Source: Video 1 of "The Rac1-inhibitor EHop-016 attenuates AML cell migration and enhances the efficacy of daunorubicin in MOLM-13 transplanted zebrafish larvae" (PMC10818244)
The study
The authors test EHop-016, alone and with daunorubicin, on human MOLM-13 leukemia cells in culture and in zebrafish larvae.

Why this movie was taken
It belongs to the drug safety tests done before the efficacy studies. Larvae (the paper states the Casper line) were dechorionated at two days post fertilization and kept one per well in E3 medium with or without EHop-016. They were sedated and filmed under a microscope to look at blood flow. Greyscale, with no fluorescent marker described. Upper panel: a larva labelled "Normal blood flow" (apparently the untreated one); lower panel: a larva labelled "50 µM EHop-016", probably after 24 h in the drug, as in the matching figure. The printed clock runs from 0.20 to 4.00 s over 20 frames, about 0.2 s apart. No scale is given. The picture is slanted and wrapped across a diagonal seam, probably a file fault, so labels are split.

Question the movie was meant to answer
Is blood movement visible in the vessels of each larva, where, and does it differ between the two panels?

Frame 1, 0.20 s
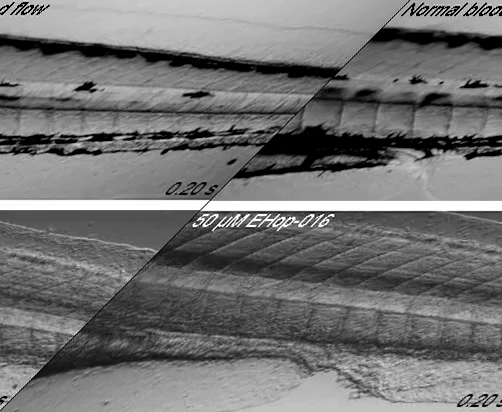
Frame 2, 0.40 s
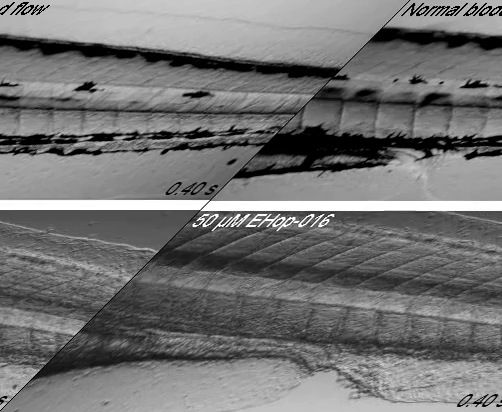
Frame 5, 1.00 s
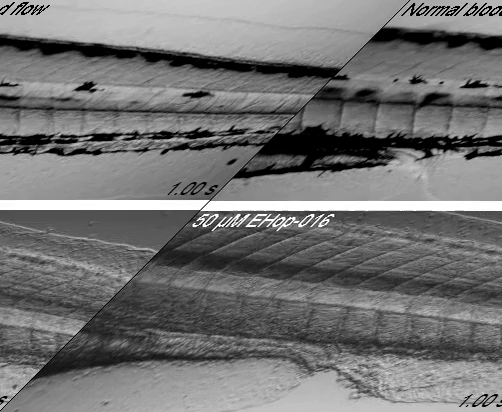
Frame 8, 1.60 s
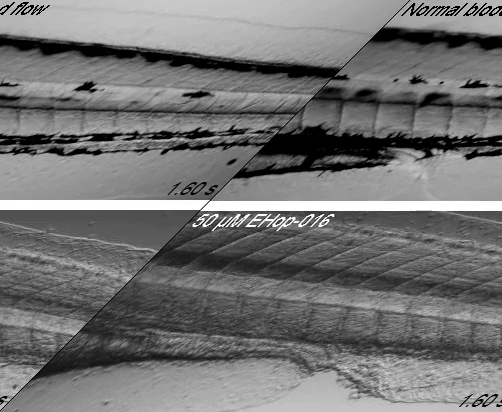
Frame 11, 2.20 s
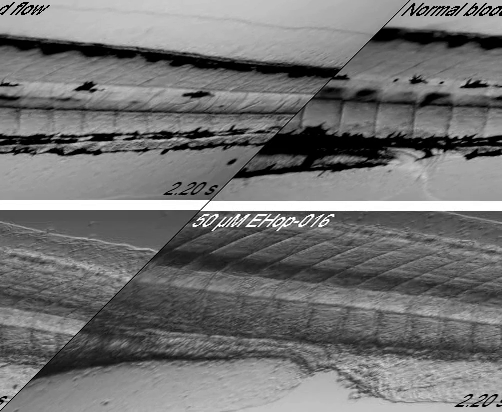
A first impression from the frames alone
Trunk red cells rock to and fro with each pulse but make no net progress. The notes on the frames record the same grain returning to about the same place at 1.20, 1.60, 2.60 and 3.20 s, with excursions of about a sixth of a muscle segment or less, while the surrounding muscle stays still. The untreated larva's vein contents are replaced at each step. From established physiology, a stopped heart would leave the column still and working flow would carry it away. My inference is that pulses still arrive but forward transport has failed, through regurgitant or weak pumping, a blocked outlet or high resistance. This is more specific than 'reduced blood flow' and suggests a particular kind of toxicity.

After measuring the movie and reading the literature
Stalled blood rocks with almost no forward progress
In the one drug-treated fish larva filmed, the red cells in the main trunk vessel swing back and forth about two or three times a second and come back to nearly the same spot, creeping forward at most slightly, in a vessel where visible movement stops abruptly near the end of the gut.

The first reader said red cells in the treated larva rock with each pulse and make no net progress. The rocking is confirmed; the lack of progress holds only approximately. This is one treated larva, one untreated, four seconds.

After undoing the shear and correcting a body drift of under 0.3 px, movement in the treated larva is confined to one axial band that stops abruptly near the end of the yolk extension, with faint movement in three intersegmental vessels. The same irregular grain keeps returning: frames seconds apart correlate at 0.5 to 0.6 while intervening frames are anticorrelated. The untreated vein and aorta never return to an earlier pattern. The reader's four instants match better than 99.8% of random sets. Four of six separately fitted windows share one time course with a 5 to 8 px swing; two failed. The rhythm fits 2 Hz, or 3 Hz aliased, and narrowly beats the best of 300 shuffles. Six of six tissue and tail boxes do not follow it; the intersegmental vessels do, weakly.

Re-checking changed two statements. My zero-drift estimate selected pairs by fitted position and was circular. Unselected tests allow a tailward creep of 0.2 to 0.5 px/s, one to two pixels over the movie, less than one swing. The untreated vein's weak best match is about 72 px/s, so forward transport has nearly failed in comparison, though panel scales may differ. And the swing does not fade steadily into the stop: it drops once, near branching vessels, then stays flat to the end. That counts against a simple closed elastic tube and leaves room for a leaky block, a moving plug, or a vessel leaving focus.

The reader offered regurgitation, a weak pump, a blocked outlet or high resistance. The abrupt end of motion and the authors' own report favour obstruction, but the movie alone does not decide: the heart is not shown, artery and vein are not separated, and the nature of the block is unseen. Cause by the drug is untested here.

The paper already reports two larvae with heartbeats, no circulation and a ventral tail obstruction, citing this video, and Fig. 2B marks the same place. Figs 3 and 4 do not address it. What it leaves out in the passages read is the rocking, which its variance map paints the same red as true flow. The nearest other case opened is clots in the caudal vein plexus of smarca5 mutants. Pulses rocking stalled blood is expected physiology, so the value is mainly in how that figure should be read.

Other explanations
1. Weak or regurgitant pump without a discrete block (about 0.2). For: gives to-and-fro motion, a non-tapering swing near the stop fits it, heart not filmed. Against: abrupt end of visible motion, and the paper's report of an obstruction. May coexist with a block.
2. Partial block with slow leak or collateral escape through intersegmental vessels (counted within the best explanation). For: possible creep of 0.2 to 0.5 px/s, flat swing, weak in-phase motion in 3 of 3 visible intersegmental vessels. Flow headward of x about 90 was not tracked.
3. The vessel merely leaves focus at x=262 and continues (about 0.1). For: flat swing up to the end and a trace of in-phase signal just past it (0.06 / -0.11). Against: none of the tail boxes beyond follows the rhythm.
4. Ordinary forward flow disguised by slow sampling (under 0.02): irregular texture returns to nearly the same place after 1 and 2 s.
5. Body, gut or video artefact (under 0.03): muscle, gut and yolk do not follow, frames are not repeated.

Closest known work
Nearest: PMC10818244 (source, passages read): same larva, heartbeat without circulation, obstruction at the same place. What is left as new is only the description of how the stalled cells move: in-place rocking, its rate and size, a bound on progress.
PMC8594921 (passages opened): smarca5 mutants, red-cell clots lodging in the caudal vein plexus; similar site, different cause, no rocking in the passages read.
PMC2773122 (passages opened): reversing flow in the normal embryonic heart, greatest at the atrioventricular canal; shows to-and-fro flow is ordinary there, but in the heart.
PMC8564058 (passages opened): ATX-LPA6-ROCK signalling constricts the caudal vein plexus; a conceivable route to a block, not Rac1.
PMC7518251 (passages opened): bcar1 mutants lack the plexus but keep normal flow patterns.
PMC10198549 (abstract in search only): drug-induced caudal vein red-cell accumulation.
No search hit described red cells rocking behind a block, but the search covers titles and abstracts only.

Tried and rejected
Withdrawn on re-check: the zero-drift figure was circular, and my reason for dismissing the 0.23 px/s drift of a check fails with it; replaced by a check. Narrowed: 'swing shrinks toward the block' rests on one drop between x 134 and 172; gain is 2.0 and 1.7 at x 90-132 relative to the tail windows but flat from x 172 to 254; the finer profile in a check also had wide intervals at x 132-194 and one near-zero correlation (0.02).
Averaged kymographs were unreadable at 5 frames/s. An iterative alignment returned no output. Artery and vein could not be separated: both halves of the band moved in phase. The untreated vein gave only 2 usable pairs in the drift code, so injected drift was the positive control. Windows below x about 90 were inconsistent and not used.

